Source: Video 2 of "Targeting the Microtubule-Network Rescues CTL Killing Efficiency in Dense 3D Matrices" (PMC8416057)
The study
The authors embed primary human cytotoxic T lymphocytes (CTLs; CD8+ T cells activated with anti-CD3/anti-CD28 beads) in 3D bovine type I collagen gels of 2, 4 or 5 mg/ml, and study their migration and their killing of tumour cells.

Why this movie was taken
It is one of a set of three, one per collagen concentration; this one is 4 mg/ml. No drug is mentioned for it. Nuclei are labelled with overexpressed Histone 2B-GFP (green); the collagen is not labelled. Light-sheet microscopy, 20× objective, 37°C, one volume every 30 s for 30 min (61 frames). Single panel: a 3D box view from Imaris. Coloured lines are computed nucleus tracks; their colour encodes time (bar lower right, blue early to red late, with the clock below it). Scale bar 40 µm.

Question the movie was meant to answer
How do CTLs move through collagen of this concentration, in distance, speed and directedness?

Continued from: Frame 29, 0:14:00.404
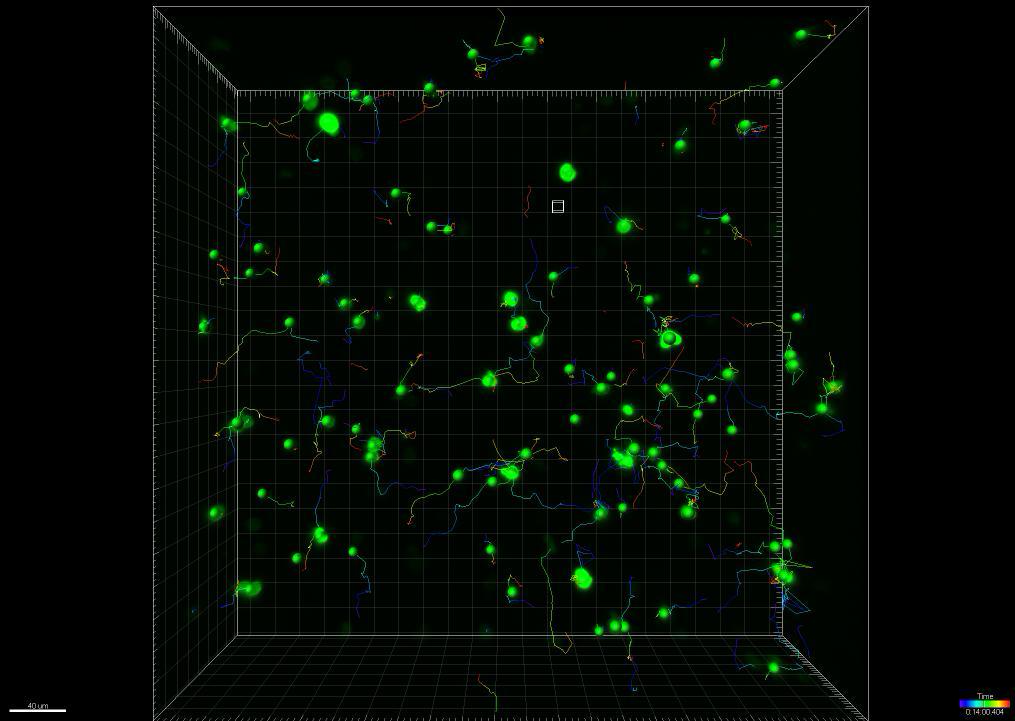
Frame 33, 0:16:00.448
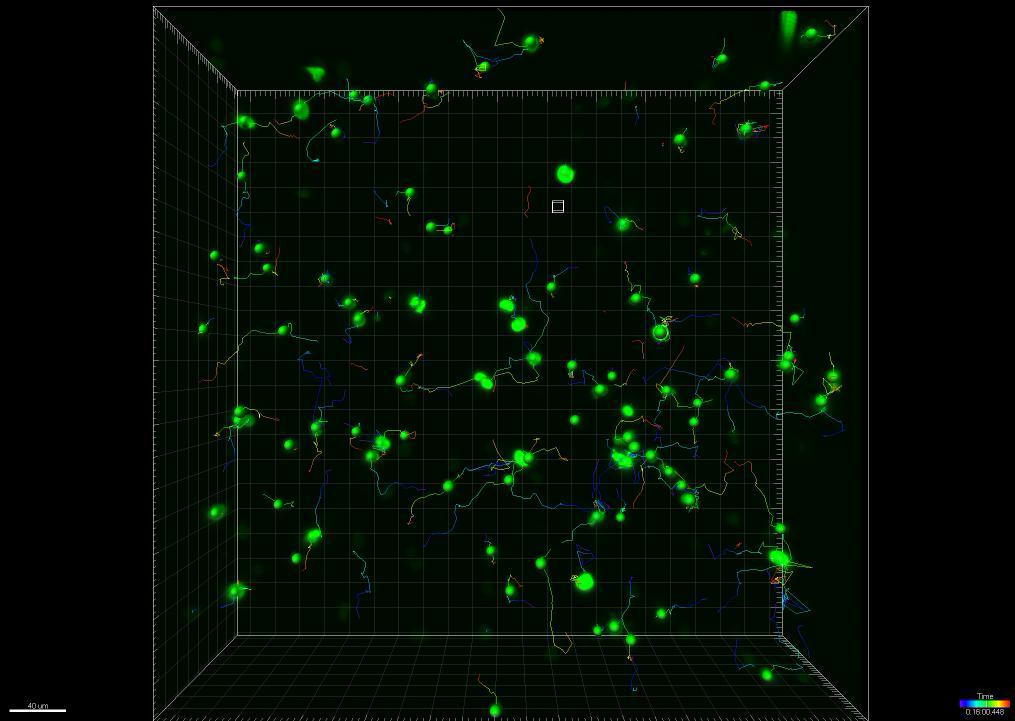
The CTLs keep forming temporary contacts and leaving them. Near the bottom, the pair that had stayed about 7 µm apart since 11:00 now separates to roughly 16 µm, as one nucleus moves off steadily. The central body, compact at 14:00, reopens into two lobes by 15:00 and stays so, making two touching cells likelier than one recoiling nucleus. Its fainter neighbour advances another 12 µm, still consistent with a shared gap. Lower down, the wedge-shaped bright body rounds up and moves about 13 µm into apparent contact with a nearly stationary CTL.

The largest body vanishes within 30 s, leaving the small nucleus beside it in place, which again favours a loosely held object over a crawling cell. A streak roughly 30 µm long at the upper right by 16:00 is too long for a typical nucleus, and is probably something moving during the scan.

One correction: two nuclei drop out for single frames and reappear nearby, so some earlier disappearances may be detection gaps rather than depth changes.

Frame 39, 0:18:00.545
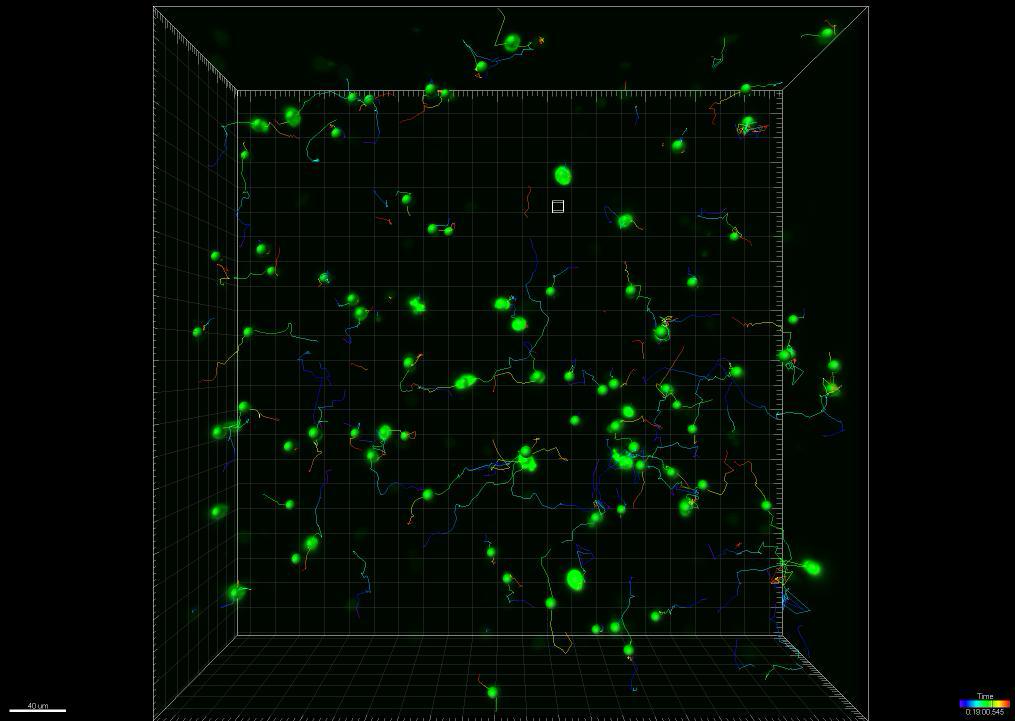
The fastest CTLs now show sustained, directed crawling over these three minutes (the frame clock reads 19:00), while many neighbours shift under 4 µm. One low in the gel covers about 29 µm, roughly 10 µm/min, alternating long and short steps but keeping much the same heading. One at left advances about 25 µm, or 8 µm/min, and one at lower right about 19 µm. Runs like these suggest that 4 mg/ml collagen still leaves some continuous passable routes, although the fibres are unseen.

The two-lobed central body moves about 13 µm away as its lobes line up along its direction of travel. The neighbour behind it advances about 13 µm onto the same line, strengthening the case for a shared route. Just below them, one CTL crawls into a cluster while another keeps leaving that area, so the group is still exchanging members.

The lower-right body again runs outward, about 25 µm mostly in the last minute; given its earlier reversals, persistence remains unproven. The upper-right streak is gone within 30 s, supporting passing material rather than a stretched nucleus.

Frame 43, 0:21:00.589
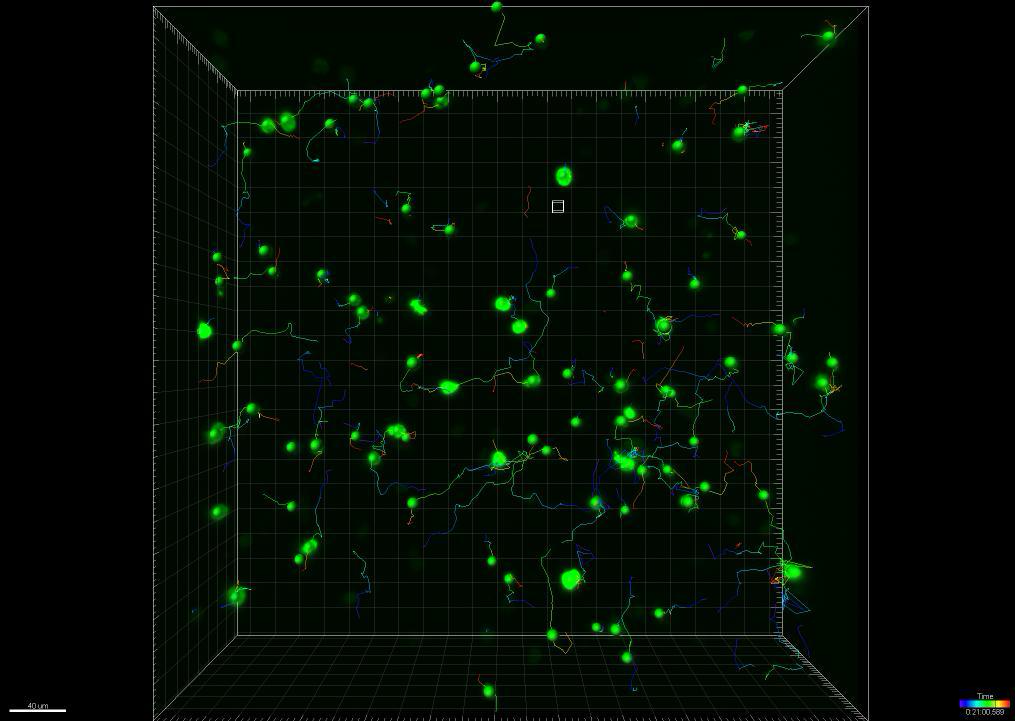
The CTLs keep alternating runs with halts, even along one heading. One low in the gel, apparently the fast runner of the last note, advances only about 3 µm between 19:00 and 20:00, then covers roughly 20 µm in the next minute in the same direction. The cell thus kept its direction through the pause, as if waiting for a gap to become passable, though a signalling pause is equally possible.

The cluster near the centre of the gel breaks up. By 21:00 two small nuclei have moved out on one side while the bright body retreats about 19 µm the other way and rounds up, so these cells were only loosely held. To the left, another bright body moves about 9 µm into apparent contact with a neighbour.

The two-lobed body draws into a spindle, then shortens with a tapered rear after about 12 µm, suiting a squeezed nucleus or two cells in file. Its follower moves only about 4 µm, so the shared route gains no new support here. The lower-right body reverses by about 20 µm, again not persistent crawling.

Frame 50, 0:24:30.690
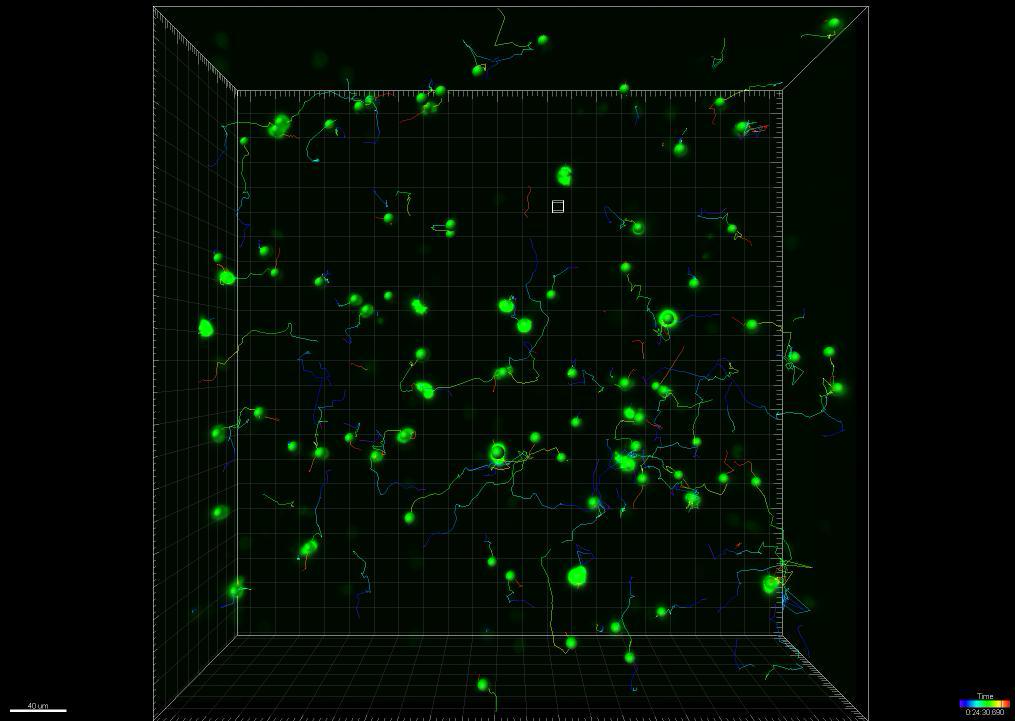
The CTLs are still combining runs, pauses and turns. The cell at the bottom of the gel, apparently the fast runner, continues for about 14 µm, stalls for about a minute, then turns sharply and covers roughly 8 µm in 30 s. Unlike its earlier pause, this one ends its heading, as if the front found a new opening, though the fibres are unseen.

Behind the spindle-shaped body, the follower resumes and crawls about 22 µm along the same line, so a shared route regains support after the follower's halt. The leader stays stretched while advancing, then slows into two lobes, so two cells or one constricted nucleus both fit.

Contacts keep turning over. At upper left, two nuclei about 14 µm apart come to overlap, while two that left the central cluster double their spacing to about 24 µm. Near the right side, two CTLs approach to about 22 µm, then pause. One nucleus left of centre resolves into two at the end; with no chromosome plate seen, closely placed cells are likelier than division.

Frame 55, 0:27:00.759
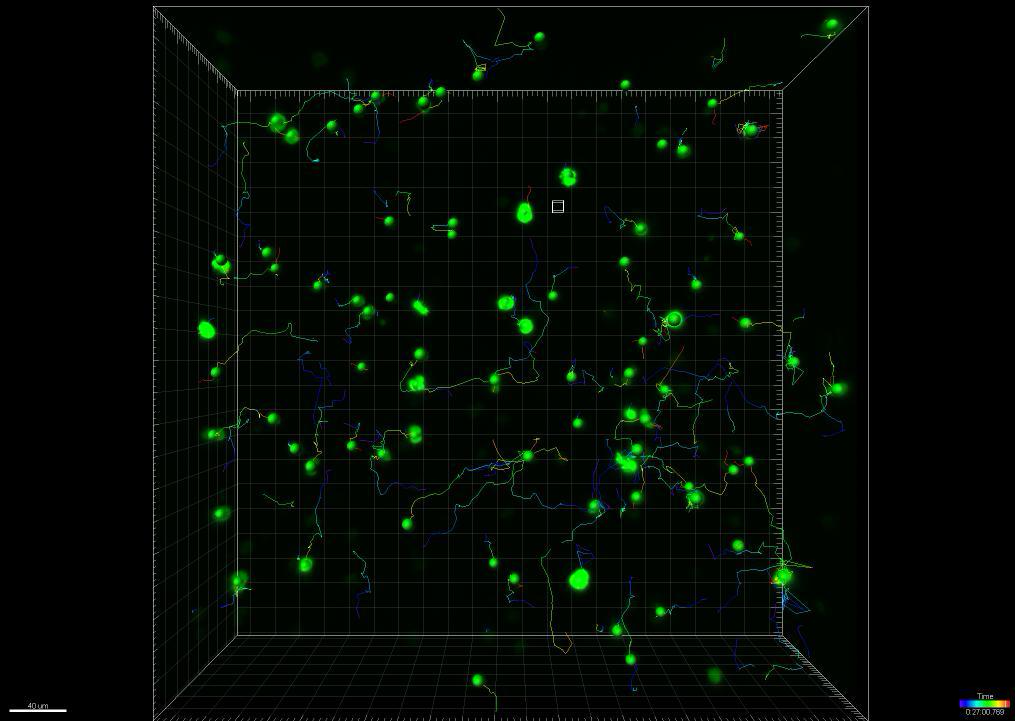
The CTLs keep pairing and parting, while one bright body probably moves by another mechanism. The rounded body that had retreated from the central cluster drifts slowly for a minute and is gone by 26:00, when a similar one appears about 105 µm up the gel over another cell. By 26:30 it lies roughly 55 µm further along nearly the same line, and then almost stops. The neighbours stay put and the covered cell reappears unchanged, so the gel did not shift. If this is one object, crawling is excluded, and the intermediate sighting makes passive carriage likelier than a separate object. The largest body of the first half, lost by 15:00, also made its abrupt shifts up the gel, so loosely held bodies may be carried by one flow or by buoyancy; that is a guess.

Among crawling CTLs, the right-hand pair resumes its approach after a pause, narrowing from about 23 to 13 µm. At upper left, the overlapped pair reopens to about 14 µm, while at the left side a bright body moves about 10 µm into apparent contact with a small nucleus. One cell that had left the central cluster turns back about 15 µm, so its departure was not a lasting run. The fast runner at the bottom is lost after 25:00, probably through depth or detection.

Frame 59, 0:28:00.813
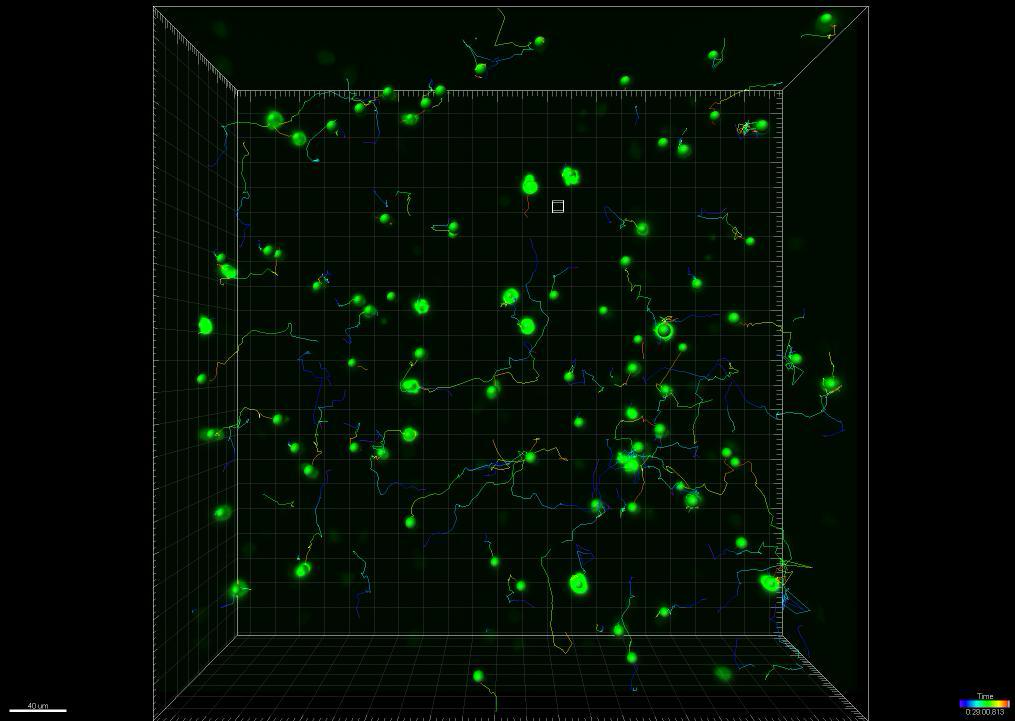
The CTLs still show every behaviour seen so far, so the half hour ends without a shared slowdown or common direction. This frame's own clock reads 29:00, and in these two minutes the bright body that had shifted to the top centre advances steadily by about 20 µm, roughly 10 µm/min and still up the gel, ending with a small lobe at its front. That could be a nucleus pushed through a narrowing, a second cell, or continued slow drift. Near the bottom, another bright body appears at 28:00 and is gone within 30 s while the nuclei around it stay put, so it too was probably passing through rather than crawling.

Contacts keep turning over. To the right of centre, two nuclei part steadily from about 11 to 22 µm, mainly because one crawls off. The right-hand pair first widens, then swings round and closes to about 9 µm, so the approach was not a straight run. Left of centre, the follower turns about 9 µm off the leader's line, ending the apparent shared route.

Three lobed or oblong bodies left of centre become rounder, fitting nuclear recoil or cells lining up in depth. The lower-right body snaps inward again, about 9 µm in the last 30 s.

One long, straight track segment joins two nuclei now visible together, so it is probably a tracking swap that would inflate measured speed.

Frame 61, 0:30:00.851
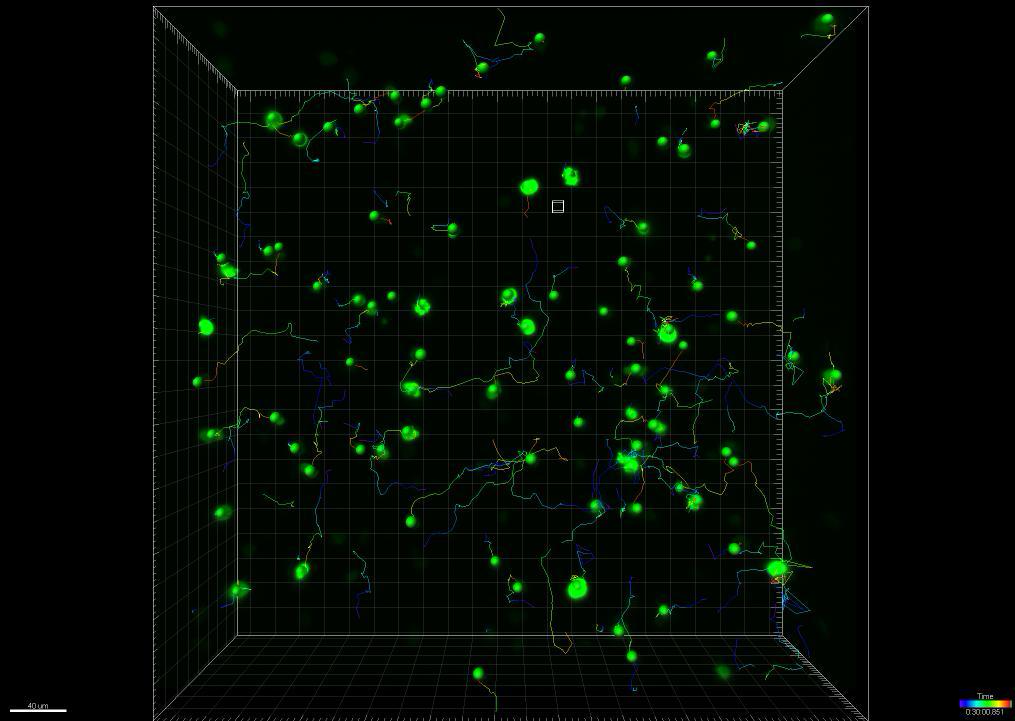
The CTLs are still crawling unevenly as the half hour ends. In this last minute a few advance 5-7 µm while most shift under 3 µm, and one at lower right makes most of its step in the final 30 s. The right-hand pair holds at about 9 µm. The pair that had been parting closes to roughly 18 µm, so that separation was not a sustained run either.

The bright body near the top centre loses its front lobe within 30 s and stops; its bulk does not follow. That suits a nucleus withdrawn from a gap it could not pass, or a second cell slipping behind. The lower-right body jumps back outward about 12 µm, then rests, so its oscillation still looks unlike crawling.

Overall, 4 mg/ml collagen permits long runs in some CTLs while others stay local. Pore limits probably contribute, but cell state and contacts could too, and neither fibres nor membranes are visible to decide.

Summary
Activated CTLs in 4 mg/ml collagen crawl individually, probably in the amoeboid way known from other work: adhesion is weak, contraction squeezes the cell body forward, and the nucleus must fit the gap (PMC9072638). H2B-GFP shows only the nuclei, often under round tracking markers, so fibres, cell fronts and squeezing are inferred. From the first 90 s the population splits. The fastest nuclei advance 10–12 µm while nearly half shift less than 3 µm, and this inequality lasts to 30:00. Between 16:00 and 19:00 one CTL runs about 29 µm on much the same heading. It nearly halts until 20:00, covers about 20 µm in the same direction by 21:00, then turns sharply by 24:30. Throughout, CTLs touch and part within minutes: a pair separates near the top around 8:00, and the central cluster breaks up by 21:00. Lobed nuclear bodies open, elongate and round up repeatedly, fitting touching cells or nuclei bending at gaps. No convincing division is seen, and no common direction or general slowdown develops.

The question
The movie answers this partly. CTLs move in 4 mg/ml collagen by runs and halts, with wide differences between cells. Runs hold about 6–11 µm/min for 1.5–3 min, with bursts near 20 µm in one minute, but over two minutes half of the nuclei shift less than about 3 µm in projection and only about a tenth exceed 10 µm. Between 13:30 and 30:00 one CTL at left apparently covers about 80 µm on one gently bending path, whereas a bright body near the top stays within roughly 10 µm from 0:00 to 30:00. Individual paths can be persistent, but headings differ, so no shared directional bias is evident. Perspective, probable tracking swaps and lost nuclei make these projected values rough. Measured the same way, nuclei in the matching 5 mg/ml film shift about half as far over two minutes (median 1.5 against 2.9 µm), while the 2 mg/ml film (2.2 µm) has a similar fast tail. That fits denser collagen restraining CTLs, but it is one film per concentration.

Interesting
First, two bodies near the centre follow nearly the same line minutes apart (13:30–24:30), until the later one turns off it after 26:00. A leader may find or widen a gap that others reuse. I am moderately sure of the shared line, but not of its cause. Imaging labelled collagen and comparing path overlap with randomised tracks would test this.

Second, one CTL pauses for about a minute, then resumes its heading (19:00–21:00). Polarity may survive while the nucleus waits at a narrow gap. I am fairly sure of the pause, less sure of the cell's identity. Labelling membrane, actin and collagen, or softening nuclei by lowering lamin A/C, would show whether pauses depend on gaps.

Third, at least two bright bodies shift far faster than crawling while their neighbours stay put, and always up the gel: the largest one by about 30 µm at 3:00 and 140 µm at 8:30, and the one from the central cluster by about 150 µm between 25:30 and 26:30. Loosely held clumps or dying cells might drift through a fluid-filled channel. I am fairly sure of the jumps, less sure that each is one object. A viability dye, inert beads and faster volumes could separate drift from crawling.

